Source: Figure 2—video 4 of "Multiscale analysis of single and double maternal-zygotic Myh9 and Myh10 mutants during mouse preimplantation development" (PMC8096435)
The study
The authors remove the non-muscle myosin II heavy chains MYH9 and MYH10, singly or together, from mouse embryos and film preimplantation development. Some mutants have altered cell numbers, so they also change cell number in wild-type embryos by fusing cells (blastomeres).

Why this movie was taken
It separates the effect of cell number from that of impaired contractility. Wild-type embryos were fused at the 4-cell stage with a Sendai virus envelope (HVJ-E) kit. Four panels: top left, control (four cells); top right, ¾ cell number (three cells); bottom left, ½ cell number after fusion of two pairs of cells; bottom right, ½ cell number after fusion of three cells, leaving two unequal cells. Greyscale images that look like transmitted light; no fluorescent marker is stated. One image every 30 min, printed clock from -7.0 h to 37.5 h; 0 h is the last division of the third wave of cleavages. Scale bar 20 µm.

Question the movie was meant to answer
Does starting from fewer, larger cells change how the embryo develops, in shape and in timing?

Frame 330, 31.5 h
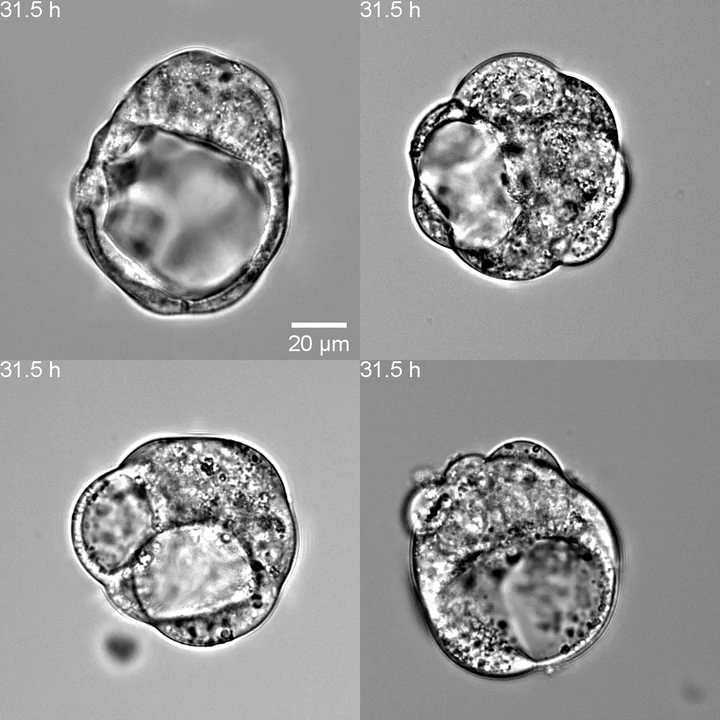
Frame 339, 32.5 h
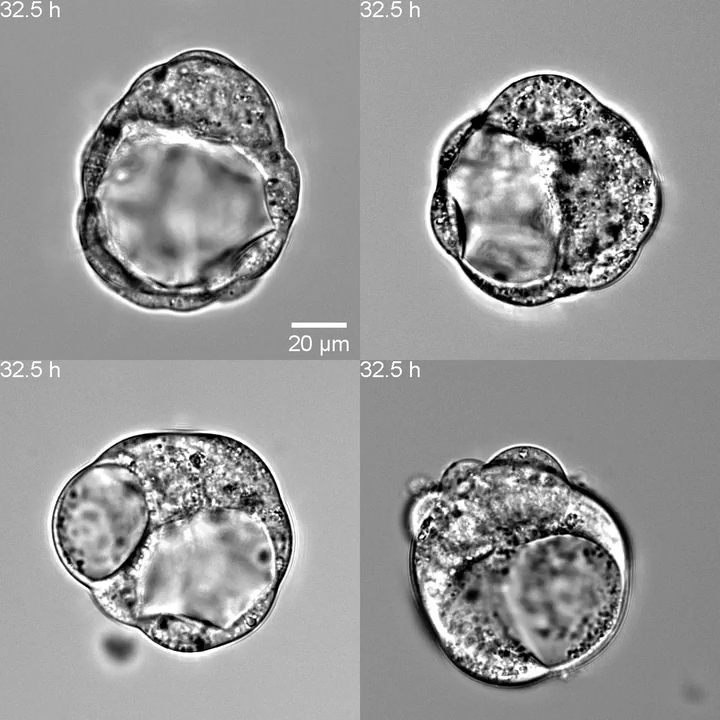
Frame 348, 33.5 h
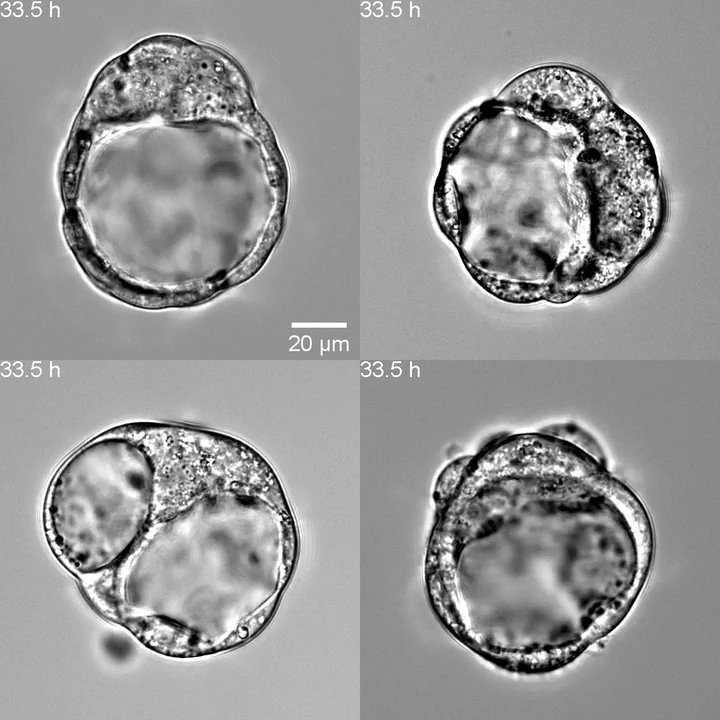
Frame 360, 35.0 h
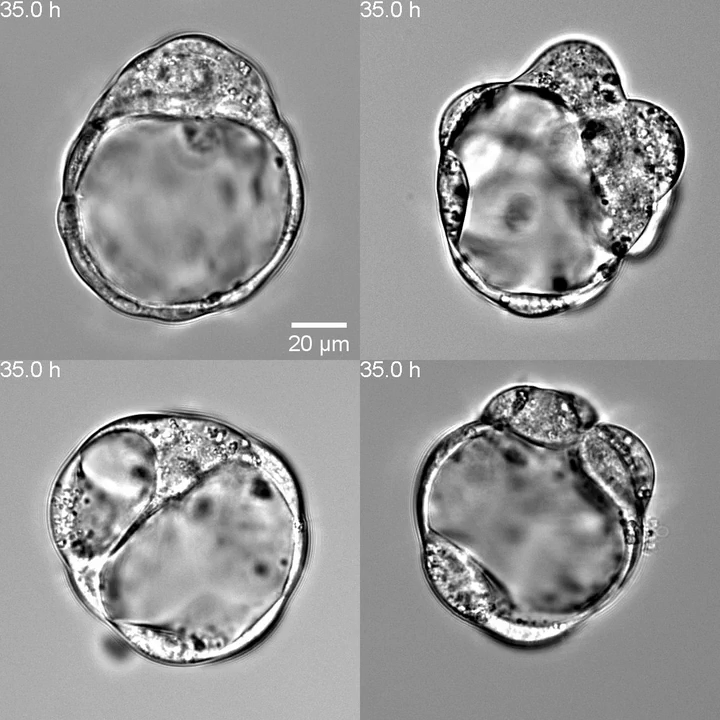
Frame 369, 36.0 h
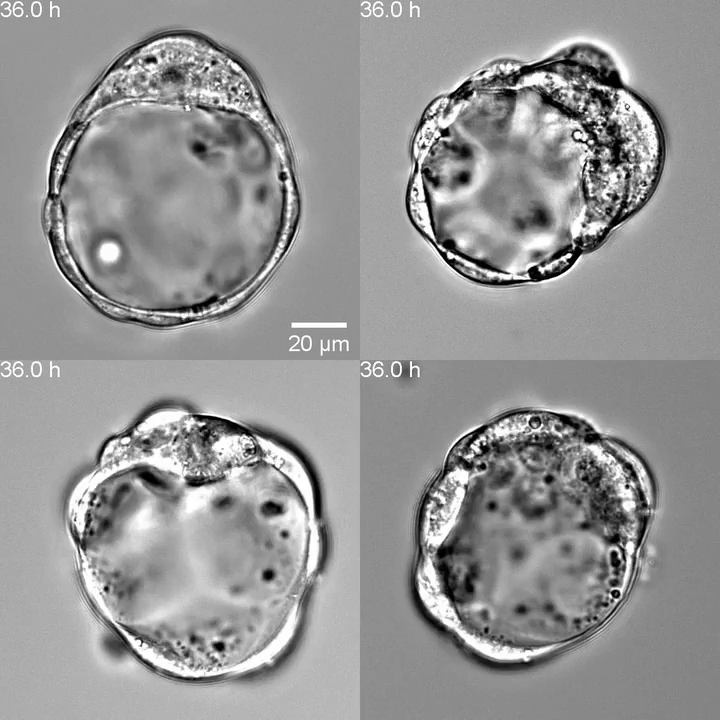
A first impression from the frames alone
A large fluid compartment grows beside the lumen, then empties and disappears. Seen: from 31.0 h an oval, granule-studded compartment swells from about 25 x 36 to 36 x 47 µm beside a cornered main cavity, with an intact wall between them. It holds to 34.5 h, shrinks to about 26 µm by 35.0 h while the main cavity widens, and has no boundary by 35.5 h. Known: mouse cavity formation involves much smaller released vesicles, and single-celled fused embryos in this study fill round compartments. Inference: one oversized cell stored fluid in a giant vacuole and discharged it, or two lumens merged. Caution: treating the shapes as spheres and spheroids, the vacuole lost roughly 23,000 µm³ while the main cavity's apparent gain (57 to 68 µm) is nearly three times that. Discharge alone cannot explain the widening, so tilting, non-spherical shape or pumping must contribute.

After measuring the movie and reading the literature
A second fluid pocket shrinks as another widens
In one mouse embryo made from two pairs of fused cells, two large fluid pockets grew side by side for about four hours, then one shrank away within about an hour while the other widened; where its fluid went was not tested.

The deciding tests, a membrane label, an extracellular dye and z-stacks, cannot be run on this movie. What follows separates what is seen from what is inferred.

Seen, in one embryo (1 of 4 in the movie, 1 of 3 fused): a main cavity appears at 30.0 h and an oval second compartment at 31.0 h, with a wall between them in this plane. The second reaches about 55 x 36 µm at 34.5 h. Its clear part is about 28 x 25 µm at 35.0 h, a wedge is left at 35.5 h, and by 36.0 h it is not recognisable, while the main cavity's section rises from 2450 to 3446 µm² by 35.5 h. Repeated frames mean that three images carry the collapse. The embryo outline stays within 1%. Internal landmarks move by up to 12 px between 34.5 and 35.0 h, one cannot be matched in that step, and the view changes by 36.0 h, so a modest tilt or focus change may exaggerate the loss. Cavity gain exceeds compartment loss by about 1.5-2x under simple shapes, with large error from the unknown depth.

A comparable sequence, one compartment collapsing while another grows, occurs in 2 of 8 embryos in the four other movies opened, both myosin mutants: mzMyh9, 1900 to 51 µm² in 2.5 h, and the multi-celled double mutant, 1462 to 162 µm² in 2 h. Both end as slits or wedges that appear to lie between cells. Against simple transfer, the summed section in mzMyh9 falls from 2732 to 1754 µm², and the two lumens are apart. Among seven embryos without a myosin mutation, only this one shows the event, though sampling was sparse. In 2 of 2 single-celled embryos vacuoles persist in sampled frames.

Inferred: two intercellular lumens, one draining or merging into the other (about 60%); a vacuole emptied by one cell (about 22%); a tilt or fold (about 13%); an outward leak (about 5%). The first reader offered the first two together without choosing; the movie cannot decide.

Separate fluid pockets that coalesce are established in mouse embryos (Ryan 2019), and theory predicts drainage and coalescence. The source paper's two figures of this experiment show single cavities, and the parts of the text that I read do not mention a second compartment. What is left as new is the size and duration of one event in one embryo with few, large cells.

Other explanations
1) Giant vacuole in one cell, emptied into the lumen: about 22%. For: smooth outline, thin rim, granular wall thickening as it shrinks; vacuoles of blastocoel size are reported in single-celled embryos. Against: in 2 of 2 single-celled embryos vacuoles stay in sampled frames, which could miss quick emptying; 2 multi-celled embryos show pockets that end as slits or wedges. 2) One continuous lumen seen as two, or a compartment leaving focus by tilt: about 13%. For: single plane, 10-12 px landmark shifts at 34.5-35.0 h, evident change of view by 36.0 h, clear dome at 35.0 h may be partly focus. Against: separate appearance at 31.0 h and outline nearly constant through 35.5 h. 3) Loss to the outside: about 5%. Against: embryo area does not fall, but the segmentation is coarse and pumping could mask a leak. Repeated frames reduce time resolution but do not make the event.

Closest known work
Nearest: PMC6912163 (opened in passages), Ryan 2019: multiple fluid pockets at the base of mouse trophectoderm cells coalesce into one lumen. Same: several pockets, one cavity. Different: there normal embryos and small early pockets; here one fused few-cell embryo with a pocket of about 55 x 36 µm lasting about four hours. PMC8445475 (opened in passages): theory of basolateral lumens in which one collapses into another or they coalesce. PMC13571819 (opened in passages): review stating that microlumens drain into one dominant blastocoel. PMC8096435 (source, opened): inflating vacuoles in single-celled embryos. Dumortier 2019 is known only through these citations. PMC10656516 seen in a listing only. Left as new: size, duration and setting of one event.

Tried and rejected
Repeated frames, large rotation and outward leak were checked; the first is excluded as a cause, the other two are only made unlikely. The first reader's threefold volume mismatch was re-traced: about 1.5-2x and dependent on assumed depth. Fluid transfer was checked in the mzMyh9 repeat by summing traced sections, and did not balance. The main cavity of the double mutant was not traced, so balance there is untested. A partition in the unequal half-number embryo may be a cell boundary seen through the cavity and was not counted. Searches found no report of transient giant compartments in fused or reduced-cell embryos; title and abstract search is a weak negative.

